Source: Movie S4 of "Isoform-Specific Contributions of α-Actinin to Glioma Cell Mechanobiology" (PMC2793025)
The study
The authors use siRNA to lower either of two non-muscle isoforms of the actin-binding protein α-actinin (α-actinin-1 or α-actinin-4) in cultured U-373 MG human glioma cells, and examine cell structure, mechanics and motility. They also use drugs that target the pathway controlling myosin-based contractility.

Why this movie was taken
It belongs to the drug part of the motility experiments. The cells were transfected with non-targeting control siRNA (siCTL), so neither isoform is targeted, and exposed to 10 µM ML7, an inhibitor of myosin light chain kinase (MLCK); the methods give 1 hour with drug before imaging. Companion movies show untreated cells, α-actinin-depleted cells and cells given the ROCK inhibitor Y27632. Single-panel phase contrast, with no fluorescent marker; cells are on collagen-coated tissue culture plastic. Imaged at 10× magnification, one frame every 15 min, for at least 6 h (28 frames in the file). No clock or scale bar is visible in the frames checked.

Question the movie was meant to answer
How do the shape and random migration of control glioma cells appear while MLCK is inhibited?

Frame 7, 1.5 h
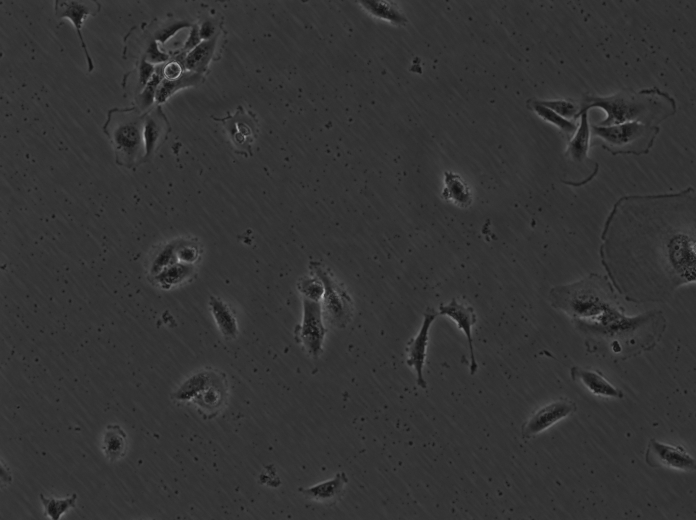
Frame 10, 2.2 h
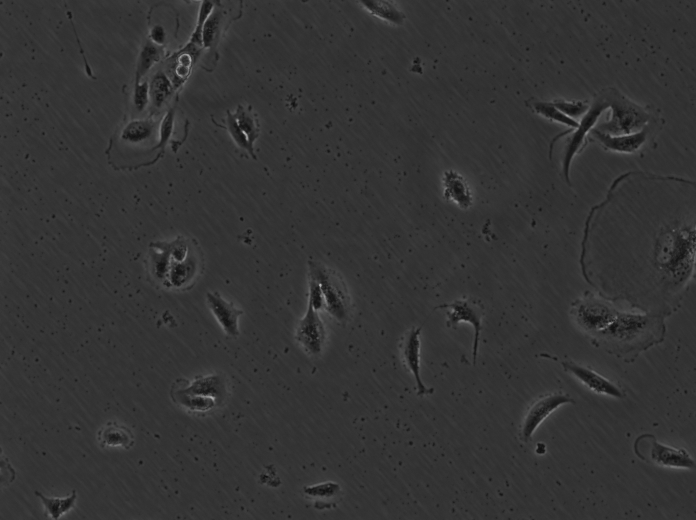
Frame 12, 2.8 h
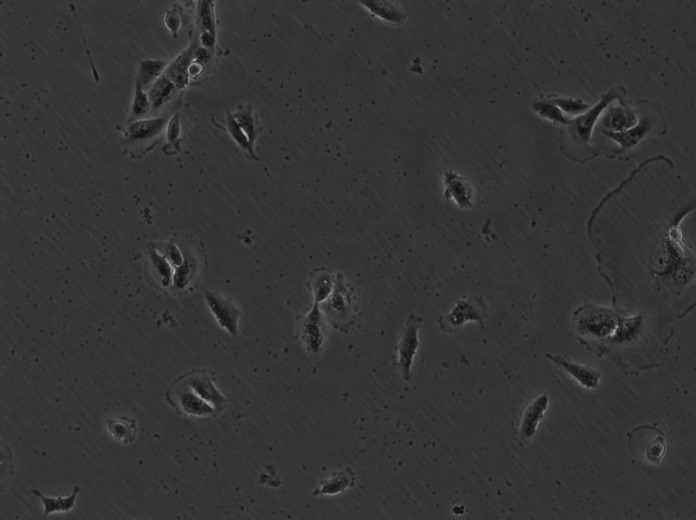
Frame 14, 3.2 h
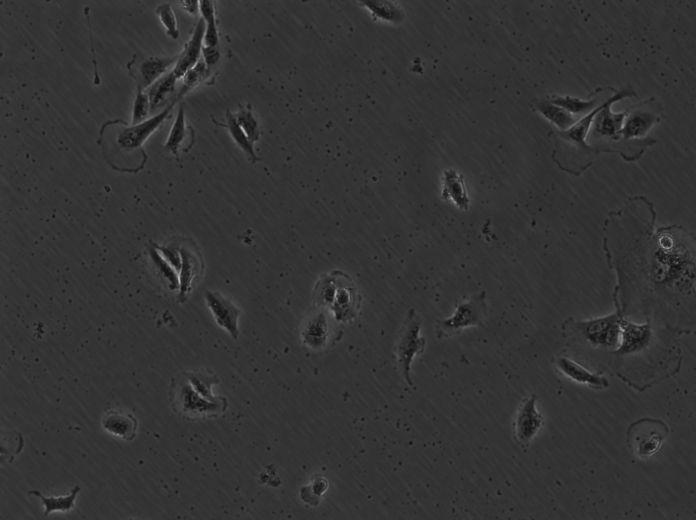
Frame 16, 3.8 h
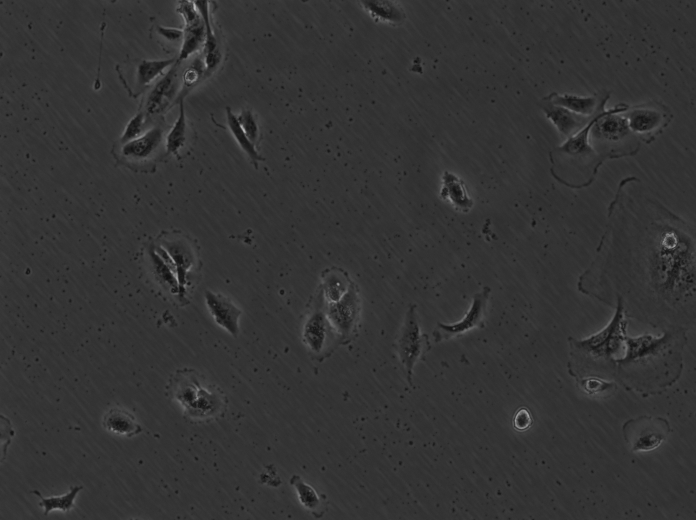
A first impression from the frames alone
The 'anchored' tail tip creeps away from its departed cell, and keeps moving after the thread parts. My notes called this tip anchored. Across the contact sheets the bulb instead shifts gradually and in one direction, away from the departed cell, from about 1.0 h to 6.8 h, while nearby substrate debris stays put. After the thread parted near 4.2 h the small body kept going the same way, so recoil toward the cell cannot explain the later movement. Inference: this is probably a cell fragment without a nucleus that keeps its own protrusion and polarity and first pulled against its parent. Motile cytoplasmic fragments are known from other cells, but generating one by tail severing while MLCK is inhibited would be unusual. Passive sliding or medium flow remain possible. Displacement was judged by eye.

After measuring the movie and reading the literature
A severed cell tail keeps moving away
In one example, a small piece of a brain-tumour cell's tail moved away from its departed parent while still tied to it by a thread, and kept going for about 2.5 hours after the thread broke; it may be a self-moving cell fragment like the recently described blebbisomes, but a passive pull is not ruled out.

Untested first: there is no nuclear, actin or membrane label, imaging is every 15 min, and there is one event. Whether the fragment lacks a nucleus, drives itself, or depends on ML7 cannot be decided here.

What is seen. A glioma cell leaves the upper-left cluster and exits the field, leaving a dark bulb on a thread. The first reader said this bulb is not an anchor but moves away, and continues after the thread parts. That is confirmed for 1 of 1 bulb. Corrected for 0.8 px of drift, it travels 51 px in frames 5-28, with 22 of 23 steps away from the parent's exit. With the detector that recovers the bulb, only 1 of 13 other tracks in the movie moved over 10 px, an object at the edge. A broader spot test missed the bulb itself and is not used.

While tethered, the bulb advances 25 px. The thread to its knob lengthens from 56 to 74 px in frames 9-13 but then shortens to 58 px by frame 16, so the ends move apart for only part of this time. A process appears at the outer tip in frames 10-11 and the bulb then occupies that place. Between frames 17 and 18 the thread lets go; it shortens from 60 to 6 px in an hour and merges with the bulb. The bulb goes on 27 px in nearly a straight line, slowing from about 4 to about 2 px per frame. Recoil toward the parent would act the other way.

What is inferred. A self-moving fragment is the best account, at about 50%. Against it, no locomotory protrusion is visible in any of the 11 frames after the break, the body is round, and smooth slowing fits a passive pull by an unseen fibre ahead (30%). No such line was found, though the trailing thread was detected. Flow remains at 10%. A nub that may be a carried speck was not confirmed by measurement.

Repeats: 0 of 5 other movies (S1, S5-S8), 0 of 2 with ML7. Two fragments in S5 and S6 moved only 11-16 px, one along its shortening thread; most other moving tracks were not inspected.

Figures 2 and 5 plot speeds only, and the passages read do not mention fragments. Figure S4, the ML7 blot, was not opened. The nearest opened paper describes blebbisomes, left on a nanotube, severed and motile (PMC11906356). What may be new is motion away before severing and reeling-in of the thread, in one event.

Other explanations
1. Passive pull by an unseen fibre or adhesion ahead (about 30%). For: rounded body, straight decelerating path, highest speed just after release. Against: no dark line ahead, although the same ray test finds the trailing thread in frames 12, 15, 18, 20; tip process in frames 10-11. A fibre below phase resolution is not excluded, and late motion could be passive even if early motion was active.
2. Medium flow on a weakly held body (about 10%). For: many single-frame floating particles (1123). Against: only 1 of 13 other comparable-detector tracks moved over 10 px; the freed thread trailed rather than being swept ahead. Those objects may be better attached than the bulb, and a check's tracker failed its positive control, so this test is weak.
3. Small nucleated cell, dying sliding fragment, or other (about 10%): no label to decide.
4. Recoil toward the parent: wrong direction. Stage drift: 0.8 versus 51 px. Both excluded.

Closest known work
Nearest, opened: PMC11906356 (passages), blebbisomes, 2025. Same: an attached cell portion, joined by a membrane nanotube, released when it is severed, about 10 um, no definable nucleus, motile independently of cells. Differs: marked blebbing there, none resolved here; myosin IIB knockdown reduces their release, whereas here MLCK inhibitor was present (not equivalent). Left as possibly new: displacement away from the parent before severing, and reeling-in of the broken thread, neither found in the passages read.
PMC5206284 (opened, passages): model paper describing self-moving keratocyte lamellipodial fragments after staurosporine; flat crescents, other origin.
Not opened, search text only: PMC4552846 (needle-cut Dictyostelium anucleate fragments bleb); PMC12341899 and PMC7500557 (enucleated cells); PMC13419584 (motile anuclear neutrophils).

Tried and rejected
Drift as the cause. A check debris-drift test: withdrawn as evidence because it did not recover the bulb; a check's detector, which does, is used instead. Automatic detection of the carried speck: not found, and the fixed-site reading in a check is contaminated by the bulb. Line ahead of the bulb: none found. Dark-mass tracking after frame 19: contaminated by the incoming knob, replaced by the bright core. First idea of a thread break near 2.2 h: dropped, beads continue above the knob in frames 10-11 and 15-17. Most of the 35 moving tracks in other movies were not inspected. In the first version I mislabelled the opened movies; they are S1, S5, S6, S7, S8.

